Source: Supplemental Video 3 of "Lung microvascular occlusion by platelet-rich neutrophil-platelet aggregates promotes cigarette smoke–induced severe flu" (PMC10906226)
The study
The authors expose mice to cigarette smoke or room air for 4 weeks, give them a mild intranasal dose of influenza A virus or vehicle, and film the lung of the live, anaesthetised, ventilated animal by multiphoton intravital microscopy.

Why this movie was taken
It is one of a set comparing exposure groups at days 2 and 4 after inoculation. This one is the room air plus flu group (wild-type male C57BL/6J mouse, no smoke) at day 2. Single panel, one 2D field. Purple (pseudocolour): FITC-dextran in the blood, marking the microcirculation. Red: neutrophils (anti-Ly6G antibody). Green (pseudocolour): platelets (anti-CD49b antibody). Erythrocytes are unlabelled and appear as dark cells within the purple vessels; black polygons are alveolar air spaces without vascular dye. The printed clock runs from 0.00 to 5.31 s over 64 frames, about 0.08 s apart. Scale bar probably 50 µm (from the matching still figure).

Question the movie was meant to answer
At this time point, what do blood flow, neutrophils and platelets look like in the lung microvessels?

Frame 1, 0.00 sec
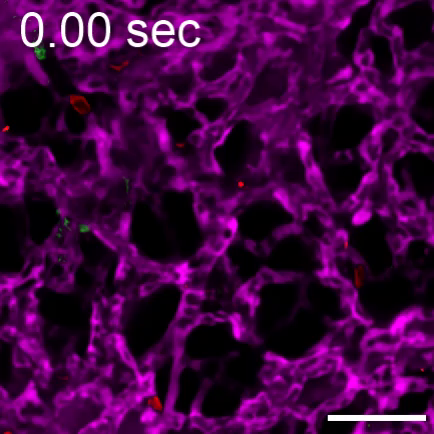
The lung's gas-exchange surface is a mesh of capillaries wrapped around air-filled alveoli. FITC-dextran marks the plasma, so the mesh shows up as a nearly continuous network around dark air spaces, and the small dark gaps inside its segments are probably erythrocytes excluding the dye. Many of these capillaries are narrower than a neutrophil. In other lung studies, neutrophils must deform to get through, which slows them and keeps a resident marginated pool even in health, while erythrocytes and platelets pass more easily. Inflammation can stiffen neutrophils and make them sticky, and neutrophil–platelet clumps can then block flow. This movie tests whether that happens two days after mild influenza without smoke.

At this moment the bed looks well filled. Dextran reaches capillaries across the field and the alveolar spaces hold no obvious dye, so there is no sign of gross plasma leak or flooding. Ly6G-positive neutrophils are sparse: a few cell-sized ones, some elongated as if fitted to a narrow vessel, plus small specks that may be cell edges cut by the optical plane. CD49b-positive platelets are few, in small patches mostly on one side, with no large neutrophil–platelet aggregate. A still frame cannot show whether blood is flowing; displacement of the dark erythrocytes in later frames will.

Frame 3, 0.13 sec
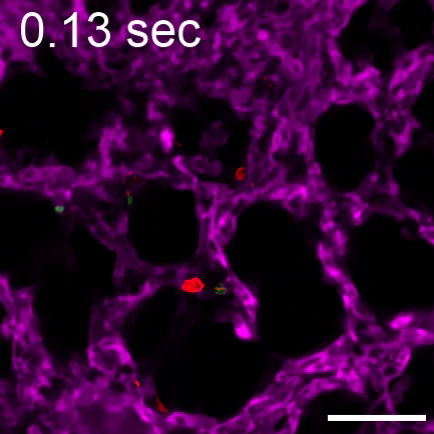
The lung is moving with the ventilator, probably inflating, and that tissue motion dominates this 0.13 s. Capillaries that crossed over the alveoli fade and neighbouring air spaces seem to merge, while landmarks such as a bright capillary end between two alveoli barely move sideways. The septa have therefore mostly shifted in depth, so the optical plane now cuts the alveoli at a wider level; true alveolar stretch may add to this. The loss of dextran-filled segments is not evidence of capillaries closing.

The same shift explains the neutrophils. One at a septal junction goes from faint specks to a full Ly6G-positive cell about 11 µm long in the same place, so it was probably already lodged there, while another near the upper alveoli drops out. Beside the first lies a small CD49b-positive patch with some Ly6G signal, possibly a platelet touching a neutrophil edge, but separated from the cell body. Erythrocyte gaps rearrange, but the motion prevents reading this as flow yet.

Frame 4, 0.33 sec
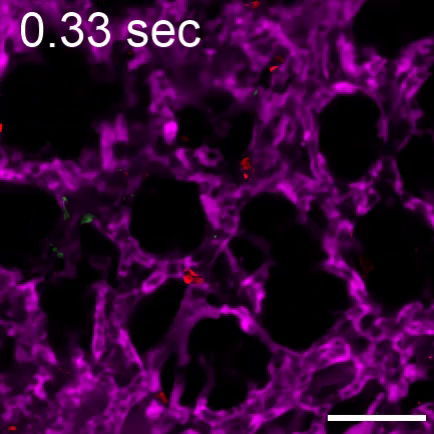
The lung has moved part of the way back through the optical plane, probably as the breath reverses, and capillaries lost from view at 0.13 s reappear filled with dextran. The isolated bright capillary end is now part of a continuous vessel arching over an alveolus, which supports the earlier reading that those segments left the plane rather than closed. The clock jumps by 0.2 s here instead of the usual 0.066 s, so the peak of the breath is not shown.

The neutrophils move with the tissue. The one at the septal junction, the one above it and the one low on a septal edge are all still there, the first and last shifted about 4 µm the same way as nearby capillaries. They are probably held in narrow segments, although 0.2 s cannot separate a brief pause from firm arrest. Their ragged Ly6G outlines probably reflect a different slice through each cell.

The platelet signal also follows the tissue. A CD49b patch in the left septa, seen at 0.00 and 0.07 s and out of view at 0.13 s, is back and displaced the same way as the neutrophils, so it was probably retained rather than delivered by flow. The patch beside the junction neutrophil is now out of view, and a depth shift is enough to explain that, so the possible contact remains untested.

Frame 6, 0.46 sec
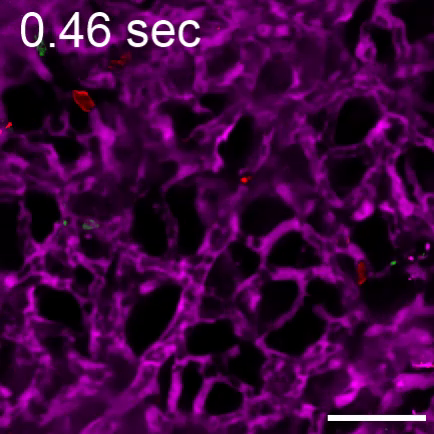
The ventilated lung has swung back to the level where capillaries overlie the alveoli. Most of this happens by 0.39 s, after which the bed is nearly still. The wide air spaces divide again under dextran-filled bridges, so those capillaries were open all along; the return at 0.33 s was only partial.

This brief stillness gives the first hint of flow: a bridging capillary with a dark core at 0.39 s is filled with plasma by 0.46 s, while a neighbouring one gains a dark gap. Erythrocytes are probably passing through, although residual depth motion could contribute.

The septal-junction neutrophil and the one low on a septal edge leave view, probably with the plane. An elongated neutrophil, about 12 by 5 µm, sharpens at the end of a dextran-filled capillary; its faint signal was there before, and it moves with the wall, as if lodged. A platelet patch in the left septa also stays put, so it was probably retained rather than carried by flow. No large neutrophil–platelet aggregate appears.

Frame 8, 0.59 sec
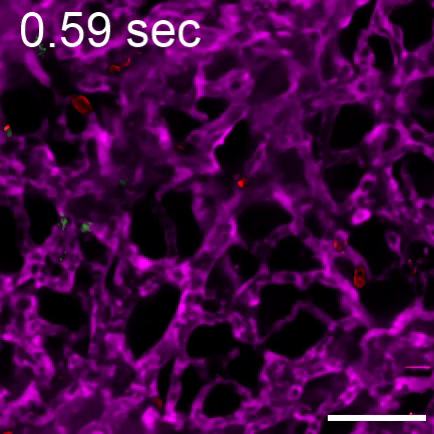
The ventilated lung drifts in depth again, more gently, and the neutrophils still travel with the tissue. The elongated one at the capillary end, the oval one near the upper alveoli and the small central Ly6G spot each shift about 2 µm the same way, with no clear slip along the vessels. That supports lodging, though only over tenths of a second.

The first two now show a bright rim around a darker centre, as expected when the plane cuts through the middle of a surface-labelled cell. Upstream or downstream of the elongated cell, a second neutrophil resolves from faint specks, so it was probably already there.

A capillary bridging two alveoli loses one limb as another comes into view, again from depth motion. Its neighbour, evenly dextran-filled before, becomes beaded with dark gaps, probably erythrocytes, but direction remains unreadable.

Platelet patches persist in the left septa. At the left edge, a CD49b speck abuts a Ly6G speck from 0.52 s, a possible small contact.

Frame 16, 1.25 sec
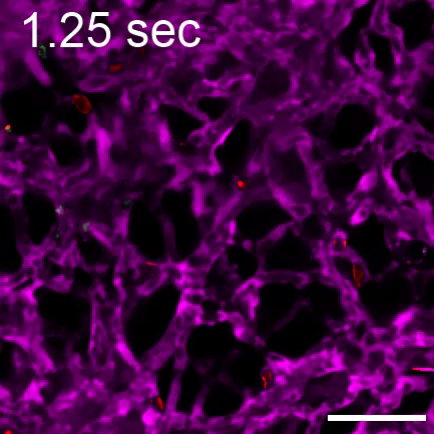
A neutrophil has probably just lodged in the bed while its neighbours are held through a breath. At 0.66 s a Ly6G speck appears on the septum bordering the central alveolus, and in the next deep excursion (0.72–0.92 s, about 0.59 s after the first) it is a distinct cell, roughly 20 µm from the septal-junction neutrophil. That site was empty at matching moments of the first excursion, 0.13 and 0.33 s, although the junction neutrophil and the same septa were in view. Arrival is therefore likelier than a depth shift. In other mouse lungs, neutrophils deform and pass slowly through capillaries under 5 µm wide (PMC12126238), which would favour such stops.

The elongated neutrophil, its neighbour in the same septum, the oval one near the upper alveoli and the small central cell all return within about 2 µm of where they were, and the junction neutrophil comes back within about 1 µm of its 0.13 s site. This is retention through a breath, though lasting adhesion remains unproven.

Around them, bridging capillaries keep their positions while their dark gaps are rearranged, probably by passing erythrocytes, so these neutrophils do not visibly block the bed.

A ragged neutrophil appears low in the field beside an air space; arrival and depth shift are both possible. The left-edge CD49b–Ly6G pair persists and partly overlaps, strengthening the case for a small platelet–neutrophil contact.

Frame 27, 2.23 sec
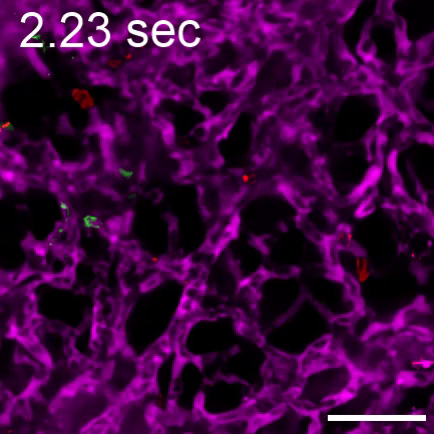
Most neutrophils in the bed stay held through two more breaths (1.31–1.51 and 1.90–2.10 s), but one is probably hopping. The ragged cell low in the field is followed by a Ly6G signal some 11–15 µm further along the same septal edge at 1.51 s. That signal holds its place until 1.70 s, fades, and at 1.90 s a signal lies about 13 µm further on. At matching moments of earlier breaths the 1.90 s site was empty although the same septum was in view, so depth motion alone does not explain it. One neutrophil pausing and advancing fits best; several cells passing in turn remains possible.

The oval, elongated and small central cells and the elongated one's neighbour are back within a few micrometres of their 1.25 s sites. The newly lodged neutrophil near the junction creeps about 3 µm along its septum between 0.72 and 1.31 s, then moves only about 1 µm by 1.90 s, as if wedging to a stop.

Between 1.64 and 1.83 s a bridging capillary goes from evenly dextran-filled to a ladder of dark gaps, probably erythrocytes entering, although depth motion contributes.

At 1.31 and 1.90 s the junction neutrophil reappears with a CD49b patch nearby, separated by a small gap of about 3–7 µm. The left-edge pair also persists, but no large aggregate forms.

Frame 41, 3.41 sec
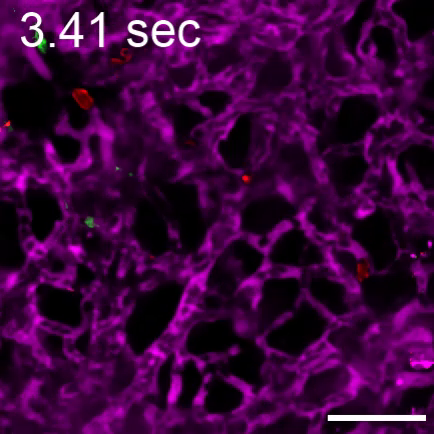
The microvessels still look perfused while most neutrophils stay held through two further breaths, at 2.49–2.69 and 3.08–3.27 s. The oval, elongated and small central cells are within about 1 µm of their 2.23 s sites, and the neutrophil that lodged near the junction no longer creeps. Firm adhesion and tight physical trapping would look alike here. The elongated cell's septal neighbour is out of view; it showed faintly just before, so a depth shift is likelier than release.

The hopping neutrophil seems to continue along its septum. At 2.49 s a Ly6G signal lies about 27 µm beyond the 1.90 s site, and at 3.01–3.08 s another about 11 µm on, while the sites left behind are empty at matching points of the breath. A second cell still cannot be excluded. The low septal neutrophil is a different cell and keeps its place.

Another neutrophil, seen earlier only as specks beside the central alveolus, is a full cell at 3.27 s; the excursions are reaching further, so it was probably already there.

Dark gaps in bridging capillaries rearrange between 2.82 and 2.95 s, probably erythrocytes passing, though depth motion contributes.

In both breaths the gap between the junction neutrophil and its CD49b patch widens, from about 4 to 7–8 µm, as the tissue moves. They are probably held separately, not as an aggregate. A left-septal platelet patch and the left-edge pair persist, with no large aggregate or obvious dye leak.

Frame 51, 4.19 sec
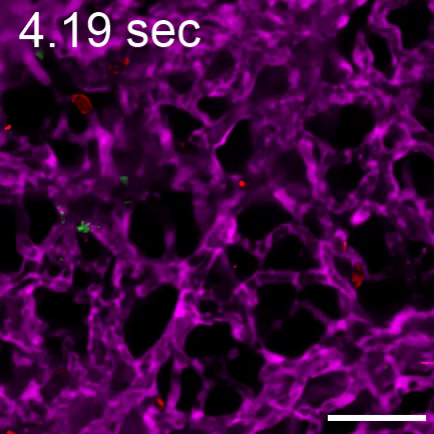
The capillary bed carries on passing blood around neutrophils that remain held through the next breath. After the deep excursion at 3.67–3.86 s, the oval, elongated and small central cells sit 2–4 µm from their 3.41 s sites, all displaced the same way with the surrounding septa, so the tissue moved and the cells did not slip. The elongated cell's septal neighbour returns faintly from 3.93 s, which supports a depth shift rather than release. The low septal neutrophil and the one that lodged near the junction are also in place. The hopping neutrophil is not seen at any of its earlier sites, so it has probably moved on or left the plane.

Between 4.06 and 4.19 s a bridging capillary goes from evenly dextran-filled to gapped, then to a long dark core edged by plasma, probably a train of erythrocytes entering, although depth motion contributes.

The junction neutrophil and nearby CD49b patch reappear during the excursion, still 7–9 µm apart. A left-septal platelet patch moves with its tissue, so it is probably retained. At the left edge, CD49b abuts Ly6G at 4.00 and 4.13 s but not at 4.06 or 4.19 s; such quick switching fits a small contact slipping in and out of the plane better than detachment.

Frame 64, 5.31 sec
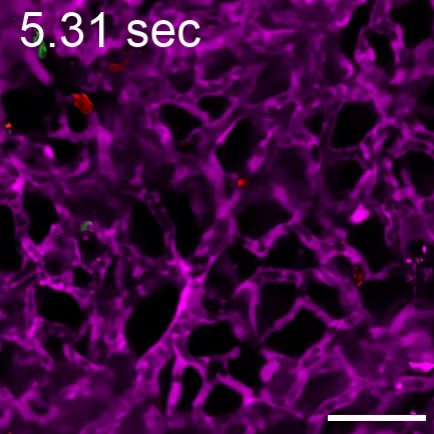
The capillary bed is still perfused, and its few neutrophils stay held through two more breaths, at 4.26–4.45 and 4.85–5.04 s. After them the oval, elongated and small central cells return within about 1 µm of their 4.19 s sites. The neutrophil that lodged near the junction is unmoved relative to the septa, more than 4 s after it appeared. The low septal neutrophil is in place during the excursions and then fades, so it probably left the plane.

From 5.11 to 5.31 s a bridging capillary goes from beaded to partly plasma-filled to a ladder of elongated dark gaps. At the same point of earlier breaths this vessel lay in the same place with a different pattern of gaps, so depth motion alone is unlikely and erythrocytes are probably still passing, though velocity cannot be measured.

The junction neutrophil and its CD49b patch return, still about 7 µm apart. The left-septal platelet patch dims in place, as it did late in the previous breath, so the plane rather than platelet loss is the likely cause. At the left edge CD49b again abuts Ly6G, consistent with a small contact.

Over 5.3 s, then, this lung shows sparse retained neutrophils, one probable arrival, one probable hopping cell, small platelet patches, no large aggregate and no obvious plasma leak. Comparison with the smoke-exposed mice needs their movies.

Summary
Dextran-labelled plasma and unlabelled erythrocytes share a capillary mesh around the alveoli, while neutrophils pause in its narrow segments. The lung makes nine excursions 0.59 s apart, near 0.2, 0.8, 1.4, 2.0, 2.6, 3.2, 3.8, 4.4 and 4.9 s, or about 100 breaths/min. At each one capillaries vanish together and then return filled with dextran, so the optical plane moved and the vessels did not close. The clock skips 0.2 s within every excursion, so the peak is never shown.

Between excursions, bridging capillaries alternate between even plasma and dark gaps (0.39–0.46, 1.64–1.83, 2.82–2.95, 4.06–4.19, 5.11–5.31 s). At the same point of successive breaths these vessels keep their place but hold different gaps, so erythrocytes are very probably passing. The oval, elongated and small central neutrophils return within a few micrometres up to 5.31 s, so they are retained, by adhesion or by trapping. One neutrophil probably arrives near the septal junction (0.66–0.72 s), creeps about 3 µm and then stays. Another probably hops along a septum low in the field (1.25–3.08 s). CD49b-positive patches stay small, and no large neutrophil–platelet aggregate or obvious plasma leak appears.

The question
The movie answers it partly. The bed is broadly filled at 0.00, 1.25, 3.41 and 5.31 s, and changing erythrocyte gaps make flow very likely, but the gap pattern changes from one frame to the next, and breathing motion, 0.066 s sampling and the skipped frames prevent measuring speed or direction. Neutrophils are sparse, about a dozen sites in the field; most are held, and at least one site is newly filled. Platelet signal is limited to small patches. The junction neutrophil and its patch stay 3–9 µm apart, with a gap that changes within each breath, and only the left-edge pair suggests contact (intermittently, 0.39–5.31 s). I see no sign of widespread obstruction in this plane. One field over 5.3 s cannot exclude blockage elsewhere, show whether neutrophils exceed uninfected levels, or test the effect of smoke.

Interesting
1. A neutrophil signal appears at four or more successive sites along one septum between 1.25 and 3.08 s, in steps of roughly 11–27 µm, pausing up to about 0.2 s. It could be one neutrophil squeezing from segment to segment, or several passing in turn. Confidence in movement is fairly good, in a single cell moderate. Label a few neutrophils sparsely and film small z-stacks gated to ventilation.

2. A CD49b-positive patch beside the dextran-filled vessel near the oval neutrophil recurs from 0.00 to 5.31 s and measures roughly 7–13 µm, far larger than one platelet. It could be a few adherent platelets or one NK cell, since CD49b marks mouse NK cells (PMC8935775) as well as platelets (PMC3554675). Identity is uncertain, persistence fairly sure. Co-label CD41 or GPIbβ with NKp46, or deplete each population.

3. Single bridging capillaries switch between plasma and erythrocyte trains from one frame to the next. Passage of erythrocytes is fairly sure; that delivery is intermittent, shaped by breathing or upstream branching, is a guess. Use labelled erythrocytes and fast line scans, gated to ventilation and compared with a breath hold.

4. The oval neutrophil borders an air space with little dextran visible around it. It may plug a capillary locally, or have left the vessel. Confidence in either is low, since a thin plane can miss the lumen. Take a gated z-stack with an endothelial label, then track the cell for minutes.

